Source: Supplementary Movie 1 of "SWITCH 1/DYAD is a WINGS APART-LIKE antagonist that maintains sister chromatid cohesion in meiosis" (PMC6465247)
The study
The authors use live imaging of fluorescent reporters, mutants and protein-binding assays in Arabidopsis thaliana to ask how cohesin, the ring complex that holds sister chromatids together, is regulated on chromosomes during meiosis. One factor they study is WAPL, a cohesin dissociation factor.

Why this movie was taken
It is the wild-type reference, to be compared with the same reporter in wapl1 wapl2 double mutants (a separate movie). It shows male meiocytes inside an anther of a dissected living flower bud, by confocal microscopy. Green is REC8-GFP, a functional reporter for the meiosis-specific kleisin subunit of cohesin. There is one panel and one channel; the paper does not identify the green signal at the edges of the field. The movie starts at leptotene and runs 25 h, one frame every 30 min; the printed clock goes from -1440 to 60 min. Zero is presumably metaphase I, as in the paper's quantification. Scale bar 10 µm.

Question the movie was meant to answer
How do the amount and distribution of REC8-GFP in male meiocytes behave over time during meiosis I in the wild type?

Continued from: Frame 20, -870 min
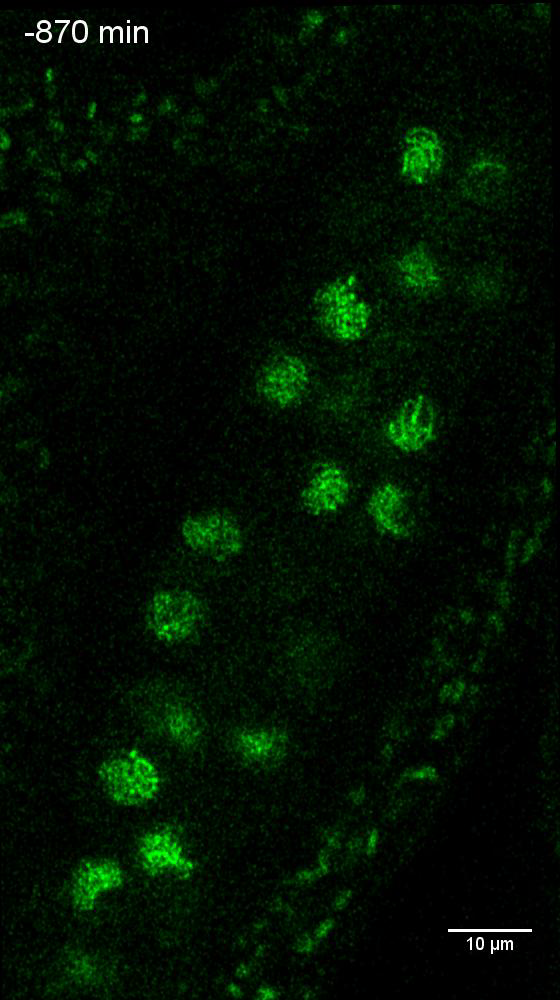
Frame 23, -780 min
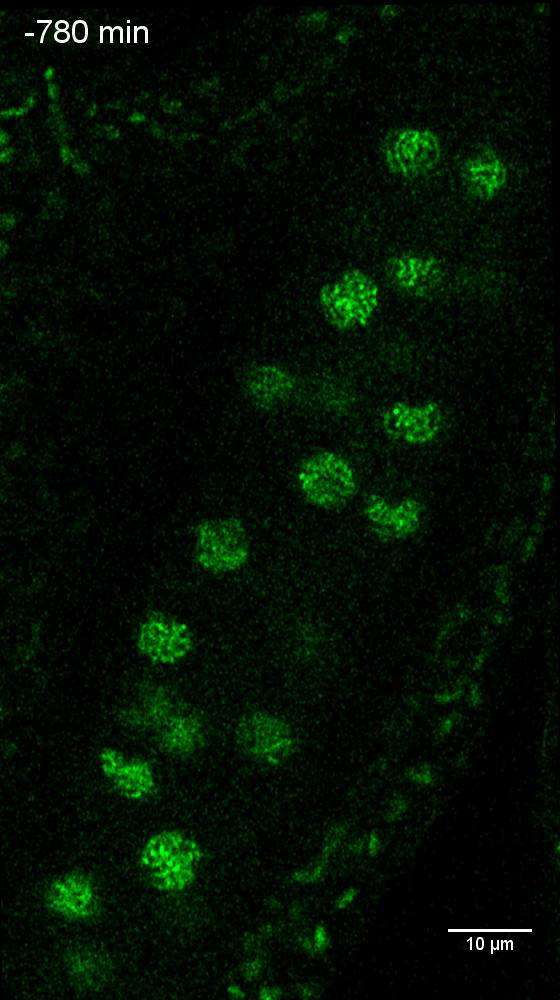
The meiocytes now carry REC8 on a coarse network of threads in most well-focused nuclei, so axis formation is probably spreading through the cohort as leptotene gives way to zygotene. In the lower-left locule, two nearly full profiles show curved strands 1 to 2 µm long with dark gaps between them, one with a small loop at -810 min, so this no longer depends on a shallow cut. The long loops in the nucleus near the anther wall have become short, beaded pieces, which suggests that a favourable section exaggerated their continuity at -870 min. Pairing still cannot be judged.

Nuclei probably keep turning with their nucleoli at the edge: the right midway nucleus was open to the right, filled out by -810 min, and is now a cup opening upward. A lower nucleus shrank from a full disc to a narrow bar within 30 min.

REC8 continues a slow, shared decline while the threads form. The brightest nuclei are now about a quarter below their level before -930 min, and both ends of the locule are lower, although the top right nucleus returns as one in the upper-left fades. The plastid-like bodies outside stay as bright as before. WAPL could already be releasing some cohesin, but bleaching could also produce so gradual a fall.

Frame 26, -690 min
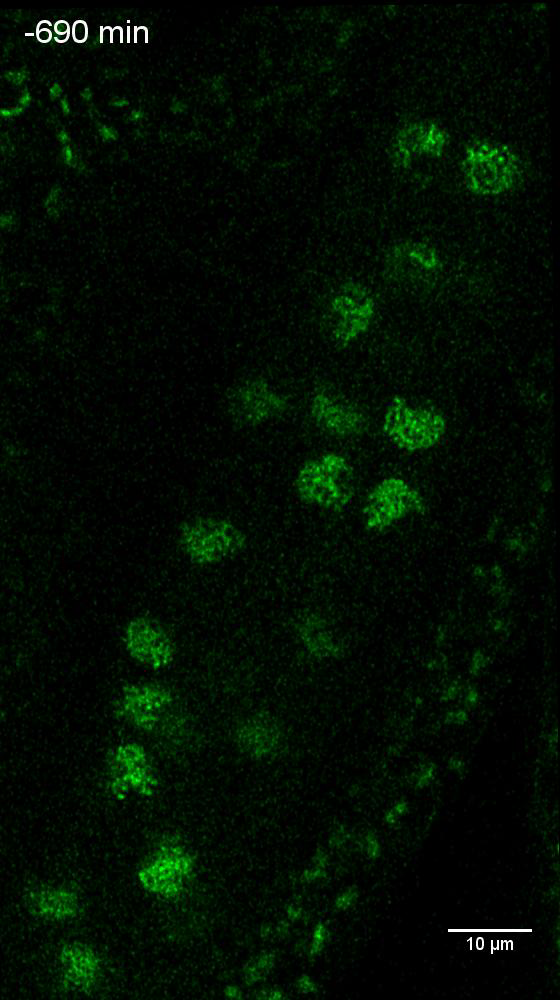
The meiocytes carry REC8 on increasingly well-separated threads, so their axes are probably thickening and shortening through zygotene, though the stage cannot be fixed without a pairing marker. In the upper-middle nucleus, a dense mesh opens by -720 min into curved strands with wide dark gaps, and this persists at -690. Its narrower profile may contribute. A V-shaped strand stands alone in the nucleus above it. Parallel stripes crossed the left midway nucleus at -750 min and two others at -720 but did not last; they could be aligned axes or chromatin moving during the scan, so they are not evidence of synapsis.

Nuclei probably keep turning around peripheral nucleoli: the right midway nucleus fills its upward-opening cup and becomes a wedge hollowed at lower right, while its left neighbour goes from full disc to notched on the right.

REC8 falls further while it is still on threads, the brightest nuclei now holding a little over 60% of their peak level. Nuclei at the upper end have dropped by about half and those at the lower end by about a third. Focus still matters, since the top left nucleus nearly vanished at -720 min and returned, but it cannot easily dim both ends of the locule for hours. Release by WAPL in mid-prophase would fit this, though nothing here reports the cause.

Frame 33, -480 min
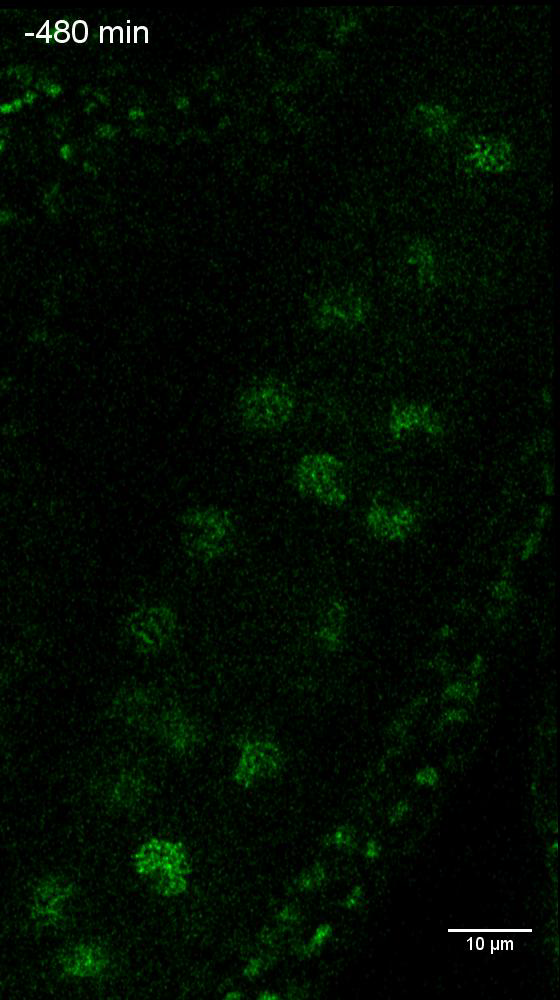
The meiocytes continue to lose REC8 as they probably pass from zygotene toward pachytene, and by -600 min their brightest nuclei hold only about half of peak and by -480 about a third. Their threads persist as they fade: the left-hand nucleus in the lower-middle locule still shows thin, curved strands at -480 min, yet they are faint. The plastid-like bodies in the outer tissue hardly dim, which argues against a general drop in detection, but GFP bleaching or greater imaging depth could contribute. Gradual loss with threads persisting would fit WAPL opening some rings during prophase, though this movie alone cannot assign the cause.

The decline runs along the locule. Upper meiocytes reach half of their peak by about -660 min, middle ones by about -570 and those at the lower end by about -480, where one nucleus still stays bright. The upper cells also reached their peak first, so they are probably a few hours ahead in meiosis, although a tilted section could add to this. Two nuclei above the bright one had turned to haze by -600 min, probably by leaving focus. Nuclei keep turning around peripheral nucleoli: the bright one is notched below, fills out, then opens again on another side.

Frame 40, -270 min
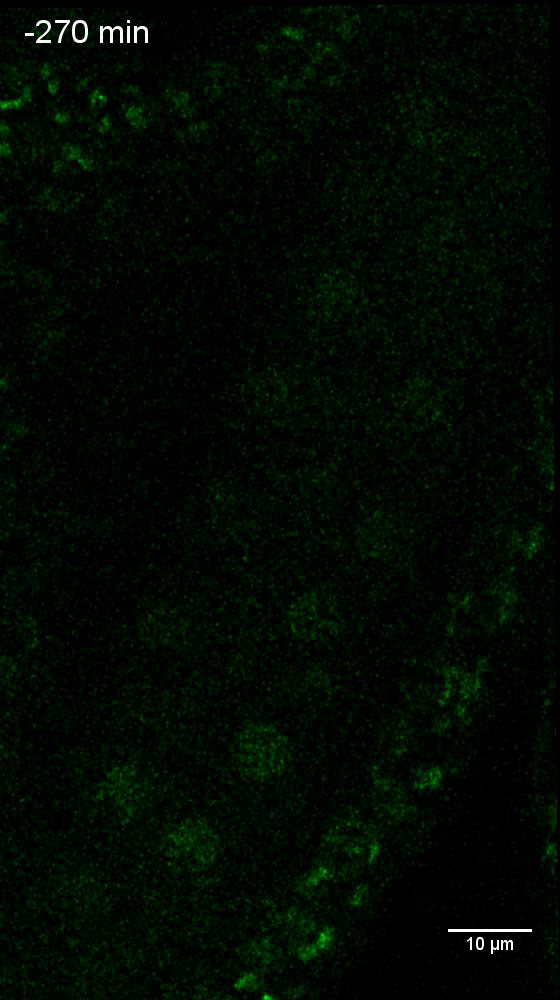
The meiocytes are losing most of their REC8 while their nuclei are still round, so this decline happens in prophase, well before separase should act at anaphase I. The brightest nuclei fall from about a third of peak at -480 min to about a tenth. Three neighbouring nuclei low in the locule carry coarse, bright REC8 threads at -450 min, are clearly dimmer by about -360, and are faint, finely grained discs at -270. Nuclei higher up sink nearly to background. One lower and one upper nucleus brightened at -450, so part of the dimming I noted at -480 was focus.

The three lower nuclei stay round and about 6 µm across as they fade, which argues against their simply leaving the section. Gradual release by WAPL is probably the main cause. Bleaching should be a minor one, because nuclei of the wapl1 wapl2 mutant, scanned at the same interval, keep clear REC8 threads at this time. The cytoplasm dims slightly rather than brightening, so released REC8 is probably diluted or degraded. In other live imaging, threads giving way to faint, diffuse REC8 marks diplotene (PMC6559805), which these cells may be entering, though the signal is too weak to fix the stage.

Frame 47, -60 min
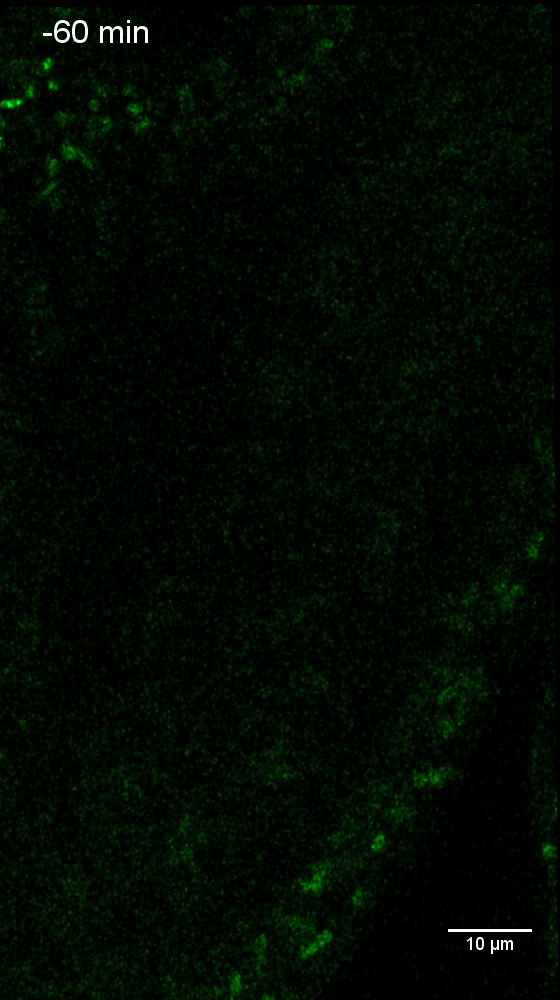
The meiocytes have now lost nearly all detectable REC8, still an hour before the presumed metaphase I, so most cohesin leaves before separase would be expected to act. The loss is gradual: of the three lower nuclei, the two on the left blur into haze by about -210 min, while the right-hand one remains a recognisable disc to -180 and is barely visible by -120. At -60 min the right-hand and lowest nuclei leave only faint patches, smaller than the earlier 7 µm discs and under a tenth of the peak signal. These could be chromosomes condensing toward diakinesis, but the signal is too close to noise to show bivalents or nuclear envelope breakdown.

This slow fade fits WAPL opening rings through late prophase better than a sudden cleavage. In the wapl1 wapl2 mutant, REC8 is still plainly visible in the nuclei at this clock time, which supports WAPL over bleaching, and fixed wild-type cells likewise lose most REC8 in diplotene and diakinesis (PMC4102442). Undetectable is not absent: in meiosis generally, residual arm cohesin beyond the crossovers holds bivalents together until anaphase I, so a small REC8 pool probably persists below detection.

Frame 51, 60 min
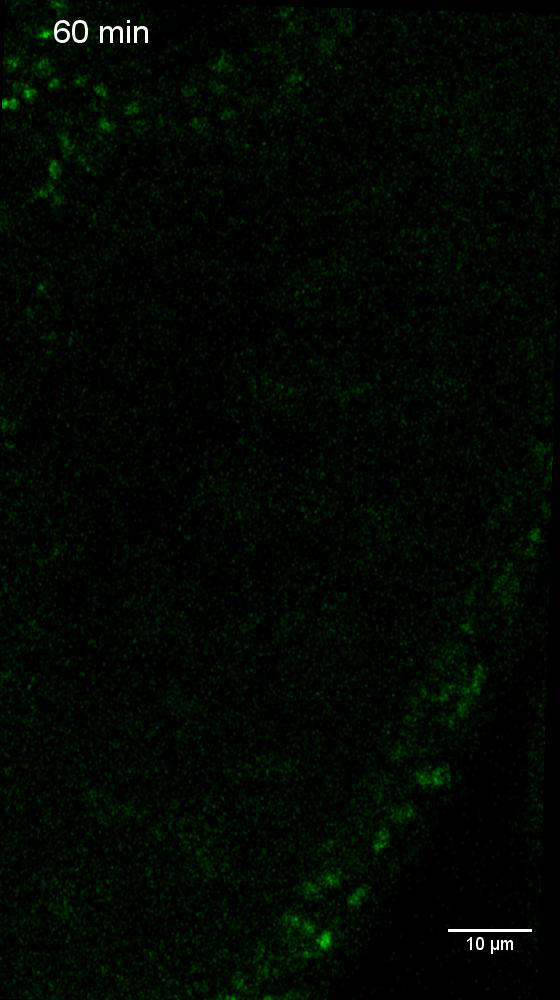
The meiocytes probably enter and leave metaphase I here, with a small REC8 pool still on their condensed chromosomes. At -30 min several cells show faint, fuzzy zones about 8 to 10 µm wide, broader than the earlier nuclei, which remain at 0; the nuclear envelope has probably broken down, letting unbound REC8 spread into the spindle region, though this is close to noise. At 0 min, compact patches appear in at least four meiocytes, three low in the locule and one higher up, mostly 2 to 3 µm long and one a bar about 4.5 by 2 µm. They fit bivalents gathered at the spindle equator, where condensation would concentrate residual REC8 enough to detect. This supports the pool I suggested at -60 min and shows that the near-disappearance then was not complete loss.

By 30 min patches and haze are gone together, and the patches do not return at 60. Separase cleaving the remaining arm cohesin at anaphase I would explain this; in other live imaging, compact REC8 dots followed by near-complete disappearance mark anaphase I onset (PMC6559805). The same sequence recurs in the study's other wild-type movie, so focus alone is unlikely, but no chromosome separation is visible. Protected centromeric REC8 should still hold sisters together, probably below detection. Wild-type REC8 thus falls mainly during prophase, leaving little for this final step.

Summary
Male meiocytes hold their sister chromatids together with cohesin rings closed by REC8, which also helps build the axis on which homologues pair. At leptotene (-1440 min) REC8 fills round nuclei as a fine mesh, several with a central hole, probably the nucleolus. By about -1350 to -1200 min the hole gives way to notches and crescents, so the nucleolus has probably moved to the nuclear edge. Over the same period REC8 accumulates, rising by about 60% to a plateau from -1260 to about -930 min. REC8 then resolves into threads, locally at -1080 min and in most well-focused nuclei by -780 to -690, as expected if axes shorten and thicken toward zygotene. Single nuclei brighten and fade throughout, probably by crossing the focal plane, but from about -900 min the whole cohort declines: to half of peak by -600, a third by -480 and a tenth by -270. By -60 almost no REC8 is detectable. Small compact patches at 0 min, probably condensed bivalents, are gone by 30 min. WAPL opening rings in prophase, followed by separase cleaving the remainder, would explain this order.

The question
The movie answers the question well in direction and timing. The distribution is fairly clear: REC8 stays nuclear through prophase, changing from a mesh (-1440 min) to threads (-690), then to faint grain (-270) and compact patches (0). The amount rises early, holds, then falls slowly from about -900 min, starting as threads appear, so over 90% of the detectable peak is lost before the presumed anaphase I and a small pool remains at 0. The second wild-type movie repeats the rise, the slow fall and the brief patches. The exact size of the loss is uncertain, because one optical section, bleaching and depth all affect brightness. Stages after leptotene are inferred, and pairing is unresolved. Wild type alone cannot show that WAPL causes the loss, but in the wapl1 wapl2 movie REC8 threads stay bright into the last hours and strong patches remain at 0, which supports WAPL and makes bleaching a minor cause if imaging settings were alike.

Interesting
Meiocytes at the upper end of the locule reach peak REC8 and lose half of it about two to three hours before those at the lower end, and the last central nucleoli are in the lower cells. Meiosis may therefore advance as a wave along the anther. Confidence is moderate, because a tilted section could contribute. Three-dimensional imaging of whole locules with a microtubule marker would show whether stage follows position.

Nucleolar gaps change direction between frames (-1290 to -690 min), so nuclei or their chromatin may turn within the cell, perhaps helping homologues meet. Confidence is low to moderate, because a shifting section could mimic this. Arabidopsis centromeres do move rapidly in zygotene and pachytene, and this needs SUN proteins (PMC11252379). Fast z-stacks with nucleolar and envelope markers in wild type and sun1 sun2 mutants would test it.

REC8 starts falling some 15 h before metaphase I, while fixed cells place the large release in diplotene and diakinesis (PMC4102442), and nuclei still carry thin threads while dimming at -480 min. Axes may keep their shape while slowly losing cohesin. The cytoplasm does not brighten, so released REC8 is probably degraded or diluted. Confidence is low to moderate. Imaging REC8 with the axis protein ASY3, with fewer exposures, and photoconvertible REC8 with and without proteasome inhibition would test both.

